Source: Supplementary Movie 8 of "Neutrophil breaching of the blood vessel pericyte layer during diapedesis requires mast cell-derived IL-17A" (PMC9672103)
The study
The authors use confocal intravital microscopy of the cremaster muscle in living, anaesthetised mice to follow neutrophils at the walls of inflamed venules, and test what perivascular mast cells and the cytokine IL-17A do in this process.

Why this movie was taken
It shows a post-capillary venule from 2 h after local injection of TNF (300 ng) together with a blocking anti-IL-17A antibody (the on-screen label reads only "TNF (2 hours)"). The mouse is LysM-EGFP-ki;α-SMA-RFPcherry-Tg. Green: neutrophils (bright GFP). Magenta: pericytes and smooth muscle cells (RFP). Dark blue: endothelial cell junctions (injected anti-CD31). Light blue: mast cells (injected anti-CD117). White circles mark TEM sites (transendothelial migration, crossing of the endothelium); yellow circles mark TPM sites (transpericyte migration, crossing of the pericyte layer). Luminal and interstitial views are shown. The printed clock reads 0:01:00 in the first usable frame and 1:45:00 in the last, taken as h:min:s. Scale bar 20 µm.

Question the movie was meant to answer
When IL-17A is blocked, how do neutrophils behave at the wall of a TNF-stimulated venule, and where and how often do they cross its layers?

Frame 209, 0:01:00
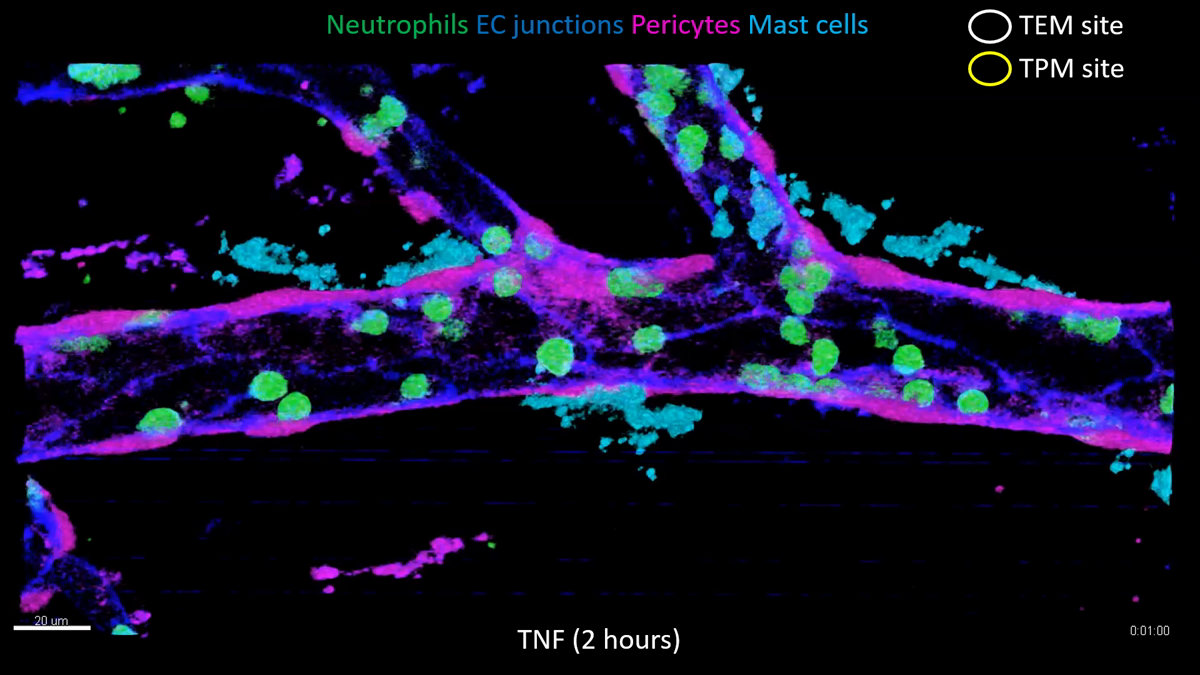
A post-capillary venule, the segment where neutrophils usually leave blood, is joined here by smaller branches. CD31 outlines the junctions of its endothelial lining, RFP-positive pericytes form an outer sheath, and CD117-labelled mast cells lie close against that sheath, near the branch points and along the main vessel. In inflamed venules generally, TNF makes endothelium display selectins, ICAM-1 and chemokines. Neutrophils then roll, arrest through β2 integrins, crawl, cross the endothelium (TEM), move along beneath it, and exit through gaps between pericytes (TPM), often several through one favoured gap (PMC6530229). IL-17 acts on pericytes more strongly than on cultured endothelial cells (PMC6530229), and mast cells are a possible local source. Blocking it tests whether either crossing step depends on it.

The venule is already inflamed: many GFP-bright neutrophils are held at the wall of the main vessel and branches, clustering near the right-hand junction. Many are rounded, consistent with luminal arrest or early crawling. One flat GFP-positive profile about 12 µm long is embedded among the pericytes of the upper-left main wall, so at least one neutrophil has probably crossed the endothelium already. The GFP-positive specks in the tissue are only about 2 µm across, too small for whole neutrophils. No TEM or TPM site is marked yet, and this single time point cannot show whether the antibody is responsible.

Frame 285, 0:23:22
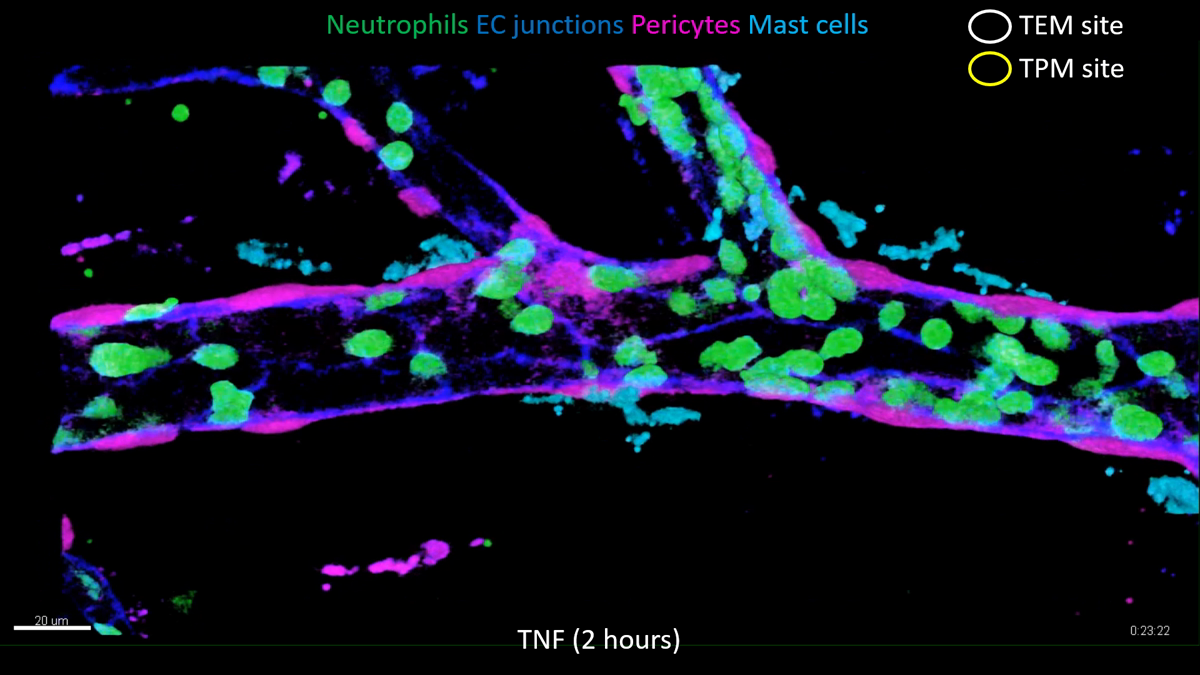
Neutrophils keep arriving at the venule wall faster than they leave it. Over about 22 minutes the GFP-covered area more than doubles, mainly in the right-hand branch, where cells now form an almost continuous file along the wall, and at its junction and the main segment to the right. The left half of the main vessel gains far less. Individual cells change position between time points, and several near the lower wall have become elongated, which suggests crawling on the endothelium as well as arrest. The patchiness probably reflects local differences in adhesion molecules, chemokines or blood flow around the junction; mast cells lie nearby, but they also flank less crowded stretches.

A few neutrophils are already pushing through the pericyte layer. From about clock 0:02:39 a rounded GFP-positive body, later about 6 µm across, bulges outside the left wall of the right-hand branch beside a pericyte and stays there, joined to GFP within the wall. On the upper-left main wall, the flat neutrophil embedded among the pericytes sends out a small tip by 0:23:22. Both fit slow TPM with the rear still held. The tissue beyond stays nearly free of neutrophils, so capture far exceeds exit under IL-17A blockade. Whether the block delays crossing needs a control.

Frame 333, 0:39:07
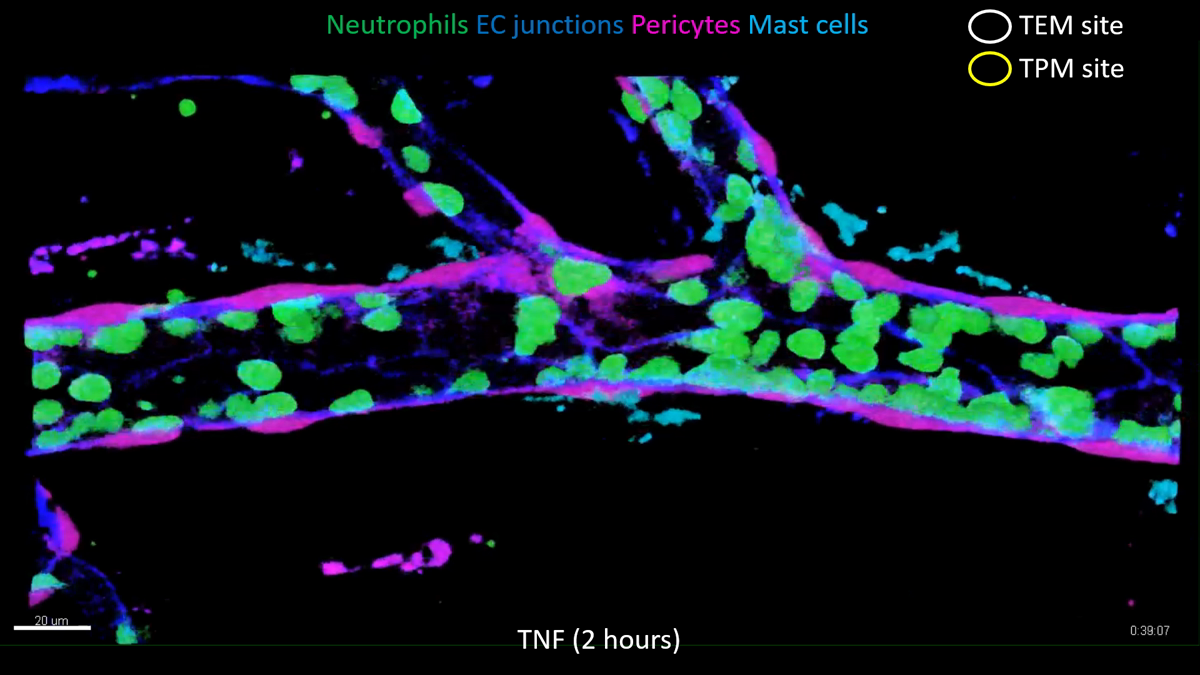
The venule wall is still loading with neutrophils, and the build-up is now spreading along the main vessel. A nearly continuous layer of cells lines the lower wall from opposite the right-hand junction rightward and persists while cells nearer the middle keep changing position. The left half, sparse before, has also gained cells along both walls. The file in the right-hand branch thinned within minutes, while clusters at the branch mouth broke up and re-formed. Cells there are probably crawling, detaching or being carried downstream, so crowding at the junction reflects turnover more than a fixed stop. The lasting lower layer suggests stable, probably β2 integrin-dependent adhesion.

Two neutrophils remain partway through the pericyte sheath. On the upper-left main wall the small tip grows by 0:30 into a rounded body about 4–5 µm across, while the rest of the cell stays flattened in the wall beside it. At the right-hand branch the bulging body also holds its place beside its pericyte. Neither moves off into the tissue, which otherwise stays almost empty. Under IL-17A blockade, capture clearly continues and the pericyte layer can be breached, but passage through it looks slow and incomplete; without a control, the antibody's share in that is unknown.

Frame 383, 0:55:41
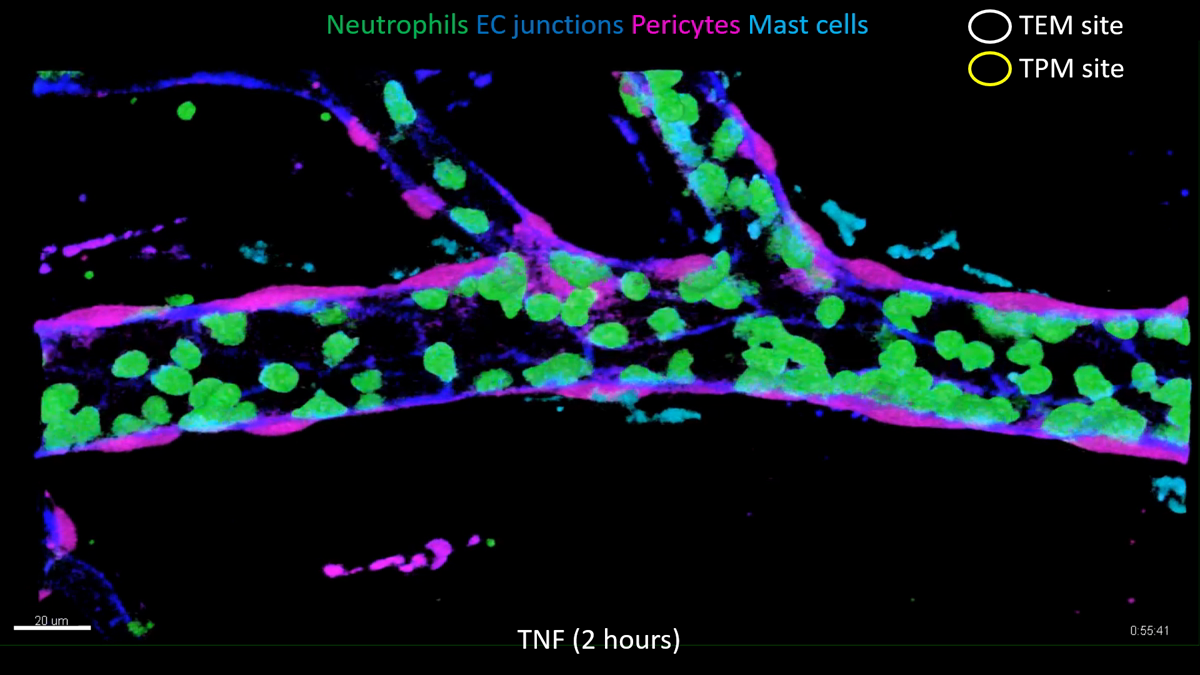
Neutrophils still accumulate inside the venule, and crowding now reaches most of the main vessel. The left half has filled further, with a cluster on its lower wall near the end and more cells below the upper-left branch. To the right of the junction, packing peaked near clock 0:54 and then eased slightly while the lower-wall layer stayed, so a mobile population exchanges above a more firmly adherent one. That layer has become lumpy, with rounded cells stacked toward the lumen; adherent neutrophils may be helping to capture others, as L-selectin–PSGL-1 contacts do in other settings. Apparent mid-vessel cells probably sit on the wall behind. The right-branch file re-formed and loosened repeatedly, suggesting recurrent supply or retention there.

The two neutrophils breaching the pericyte layer have not moved away: GFP-positive bodies still sit just outside the right-hand branch and the upper-left main wall, the latter now smaller and flatter with little GFP left in the wall beside it. Mast cells keep their places, but the CD117-labelled area shrinks by about a third; label fading or depth drift could cause that, so it does not demonstrate degranulation. Adhesion continues under IL-17A blockade, while exit looks slow; the antibody's part in that needs a control.

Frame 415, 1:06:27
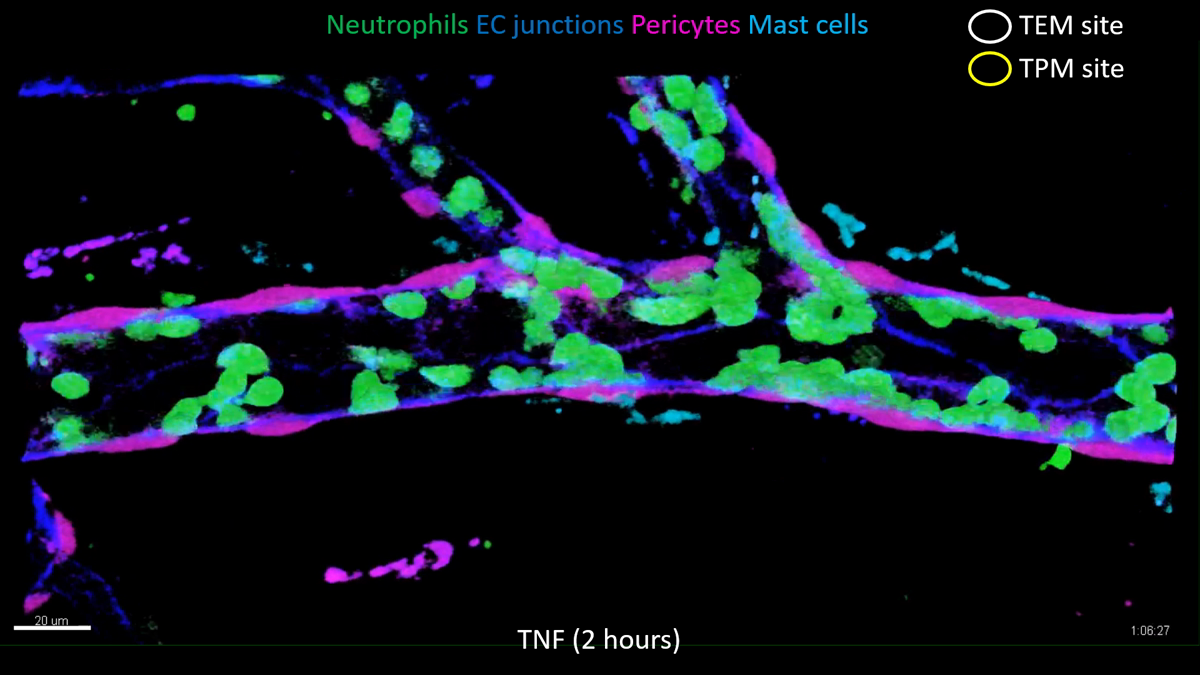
A third neutrophil now breaches the venule's outer wall, and its passage is the best resolved so far. On the lower wall toward the right end, a small GFP-positive tip pokes out at the edge of a pericyte soon after clock 0:56, while GFP spreads within the wall just above it. The tip swells by 1:01:29, and by 1:03:08 most of the cell body lies outside on a narrow neck; at 1:06:27 it still touches the wall and has thrown out a lobe on a thin stalk. This fits TPM: a leading protrusion probably found a gap in the pericyte sheath, the body squeezed through in a few minutes, and the rear remained tethered. Its TEM step was not resolved, and the site is not circled. The nearest labelled mast cell is roughly 25 µm away, too little to infer a role. A smaller tip also shows outside the right-hand branch, midway along it, at 0:57–1:01 and then fades, while the earlier bodies outside that branch and the upper-left wall stay put.

Inside, crowding eased after about 0:59, especially on the left and along the upper right, while the lower-wall layer persisted. These few exits cannot account for that loss, so detachment or crawling onward probably dominates. Under IL-17A blockade, crossing is therefore possible but slow and infrequent beside the crowd.

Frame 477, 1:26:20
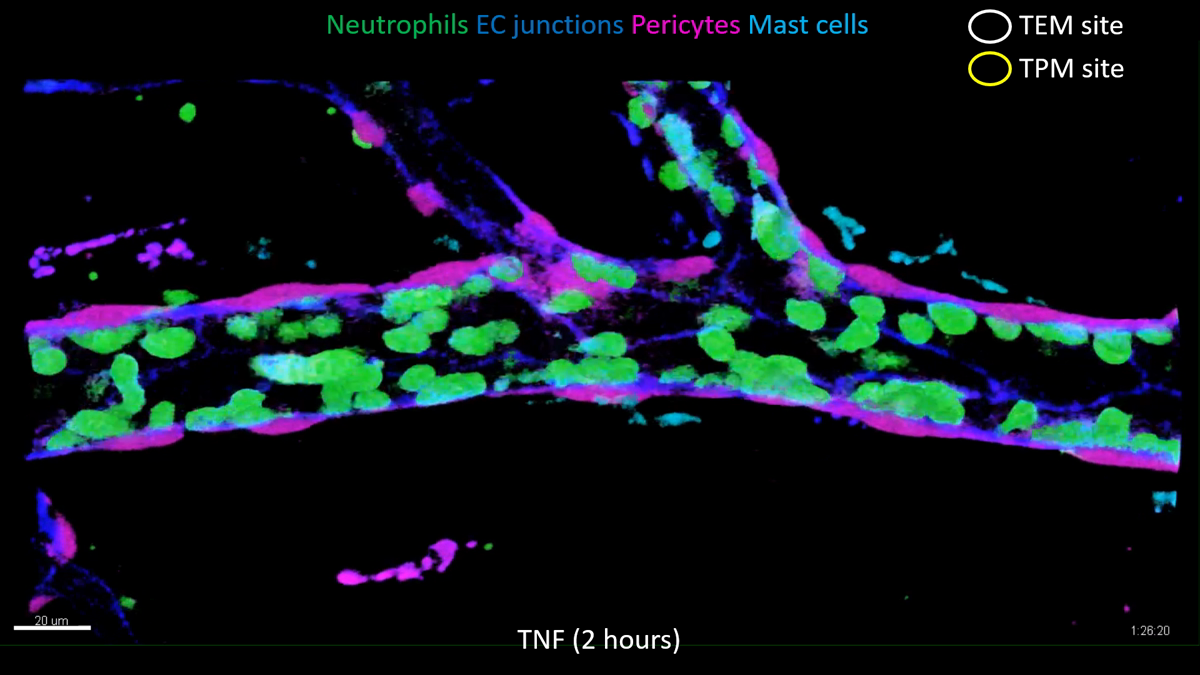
A neutrophil now comes fully outside the right-hand branch, midway along its left wall. GFP-positive flecks there from about clock 1:06 become a distinct body by 1:13:05 and a rounded one about 7 µm across by 1:23:02, just beyond the sheath. This is the clearest completed pericyte crossing so far, yet the cell stays beside the wall instead of moving into the tissue. Its TEM step was not resolved.

The lower-wall cell goes the other way: still compact outside at 1:09:46, it shrinks to a small nub at the same gap by 1:13:05, and a nub persists or reappears there at 1:17:14 and 1:23:02. It may have drawn back between the layers or left the imaged depth with its rear still in the gap, so completed TPM is uncertain. Beside a pericyte on the outer edge of the upper-left branch, a thin GFP-positive crescent appears at about 1:19:43 and enlarges by 1:26:20; this may be another neutrophil squeezing past, though a cell still beneath the sheath could look similar.

Inside, total load peaks near 1:13–1:15 and falls back, while its distribution shifts: the left half gains cells and the right-hand branch loses many. Retention under IL-17A blockade stays dynamic, with supply far exceeding visible exit.

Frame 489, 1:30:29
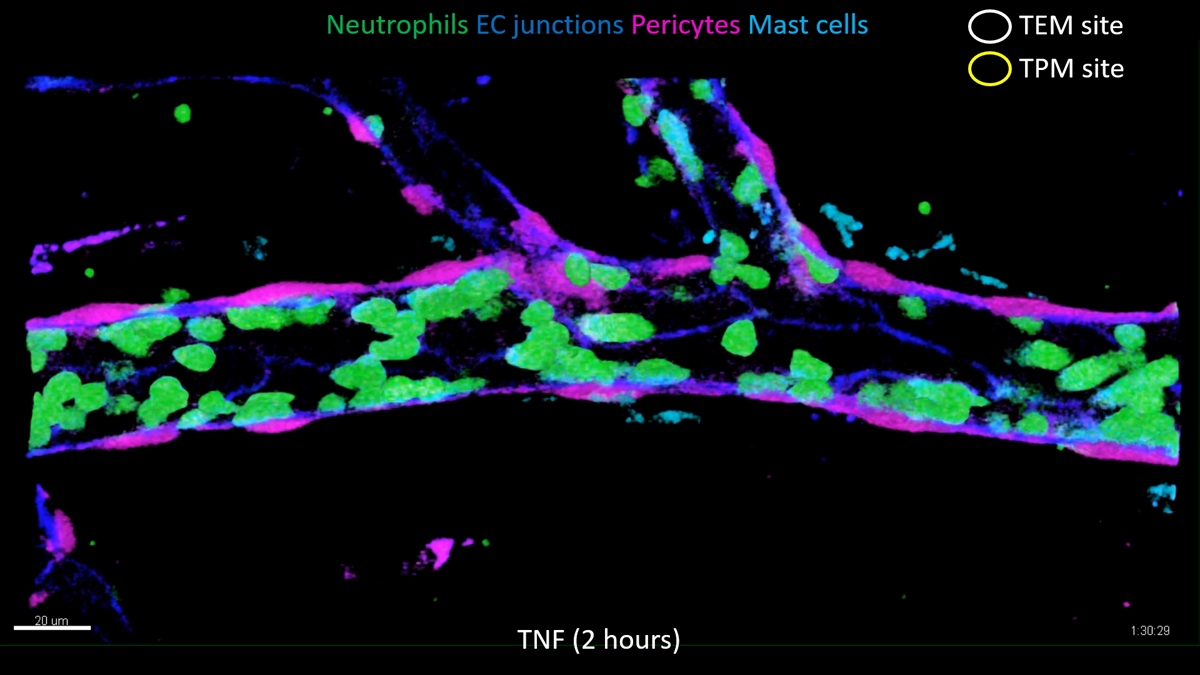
The partial crossing at the upper-left branch cannot be followed through this interval. Its GFP-positive crescent holds on the outer edge of the pericyte to about clock 1:28:00, and at 1:28:50 GFP also shows on the vessel side. By 1:30:29 only the vessel-side body is visible, which would look like a cell turning back. However, fixed RFP-positive material below the venule fades over the same three time points, so the imaged depth is shifting and the outer crescent may simply have dropped out of view. One cell straddling the pericyte, or one on each side, fits equally well.

The earlier exits persist: both GFP-positive bodies outside the right-hand branch are still beside its wall at 1:30:29, so these neutrophils remain near their exit points. A tiny GFP-positive body beside the right-hand mast cells, about 3 µm across, appears only at 1:30:29, too small and brief to call an exit.

Inside, turnover stays fast. The row along the upper right wall thins while cells, some elongated, crowd the right end of the main vessel; others pass through the upper-left branch within minutes. Under IL-17A blockade, adhesion persists while outward passage remains slow and local; without a control, its cause stays open.

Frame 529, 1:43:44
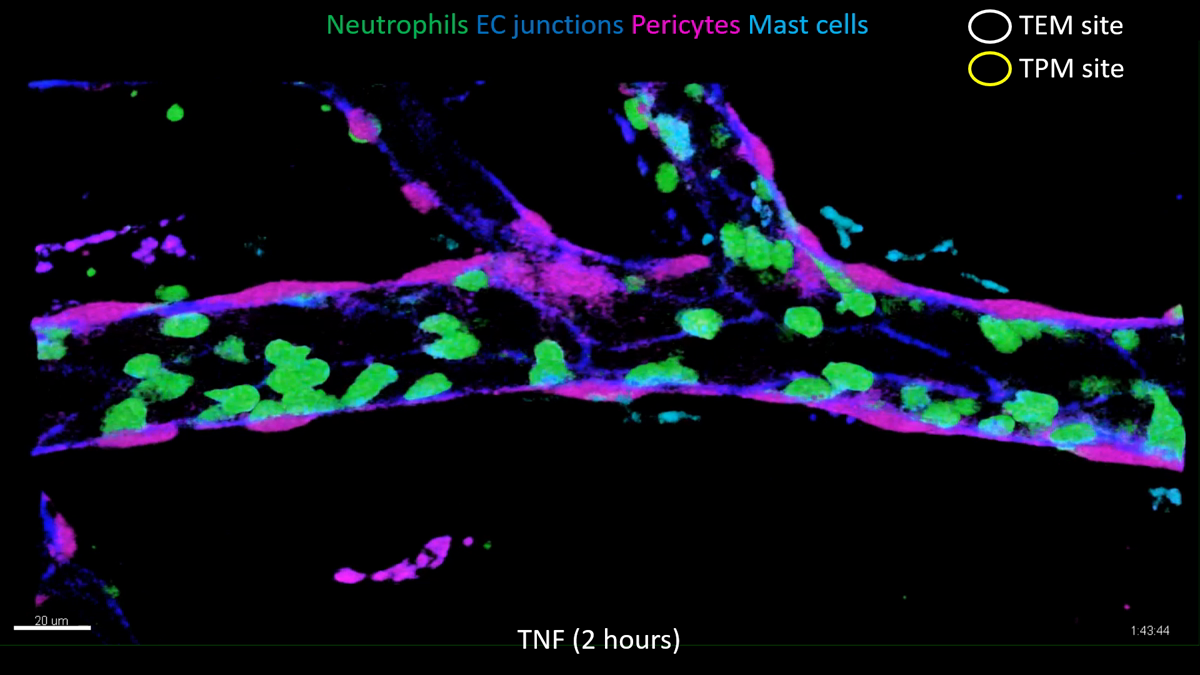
The venule loses much of its neutrophil load late in this interval without filling the tissue outside. Crowding holds until about clock 1:39:36, then the GFP-covered area falls by more than a third; by 1:43:44 the mid-vessel and right end are far sparser, while cells cluster mainly at the lower left and the right-branch mouth. Detachment into flow or crawling out of the segment is the likelier route, so even the long-lasting lower-wall layer was only partly stable. A tapered cell at the branch mouth suggests polarised crawling.

Neutrophils that breached the pericyte layer remain beside the wall even as luminal cells leave. Two GFP-positive bodies stay just outside the right-hand branch and one outside the upper-left main wall, where the flattened cell pushed out earlier. At the lower-wall gap a nub about 3 µm across shows again at 1:41:15, and the crescent on the outer edge of the upper-left-branch pericyte is back by about 1:34 and present at 1:43:44. These cells are probably held by their rear or lack a strong cue to move on; none is seen travelling into the tissue. Visible crossing under IL-17A blockade remains infrequent relative to the crowd, and its cause still needs a control.

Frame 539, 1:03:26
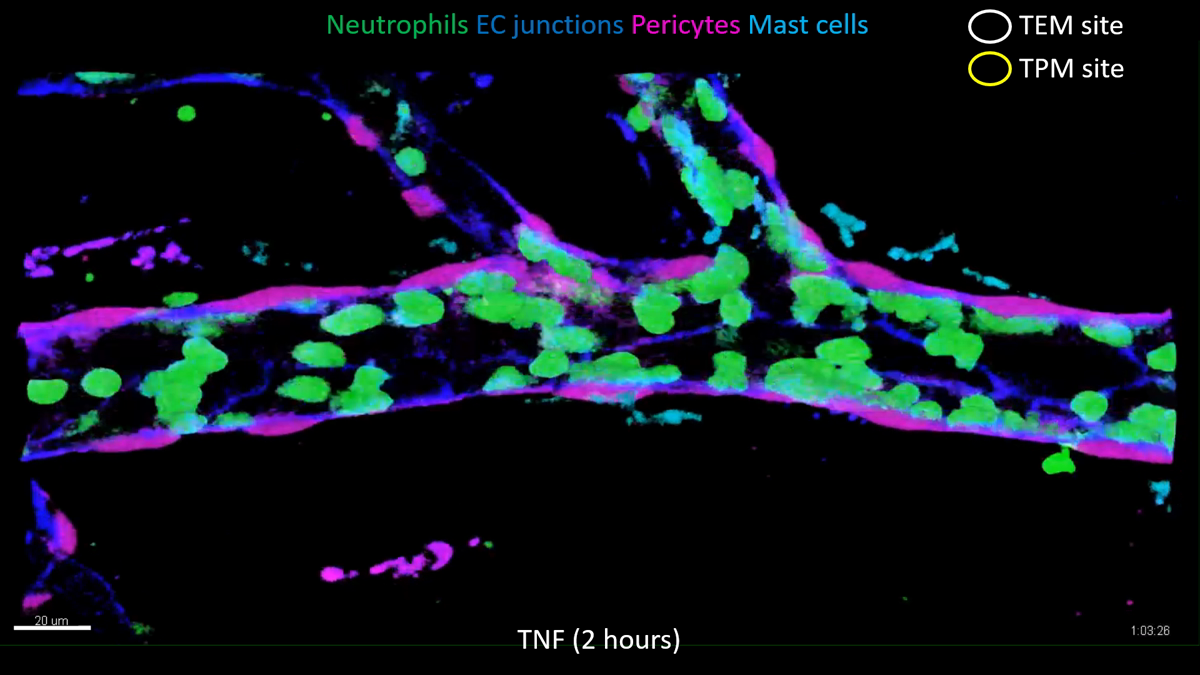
The crowded venule here belongs to an earlier state, not a refilling: the printed clock runs forward to 1:44:34, then rewinds through 1:20:12 to 1:03:26. The only new biology is in the forward 50 seconds or so, when neutrophils clustered at the right-branch mouth give way to a loose file along that branch. Crawling cells and new arrivals still exchange quickly, while the tissue outside gains no obvious cells.

The return to 1:03:26 shows the lower-wall neutrophil again. Its compact body lies outside the sheath, joined to the wall by a narrow neck beside the pericyte's edge, which strengthens the case that it came through a gap there, probably held by its rear. At 1:20:12 a small GFP-positive tip still projects at the same place, which could be the rest of that cell or a second one probing a permissive gap. In the right-hand branch, the rounded body lying outside its middle stretch at 1:20:12 is missing at 1:03:26, so in true order that neutrophil emerged after the lower-wall one. Exit under IL-17A blockade therefore occurs at several places, though few cells use it.

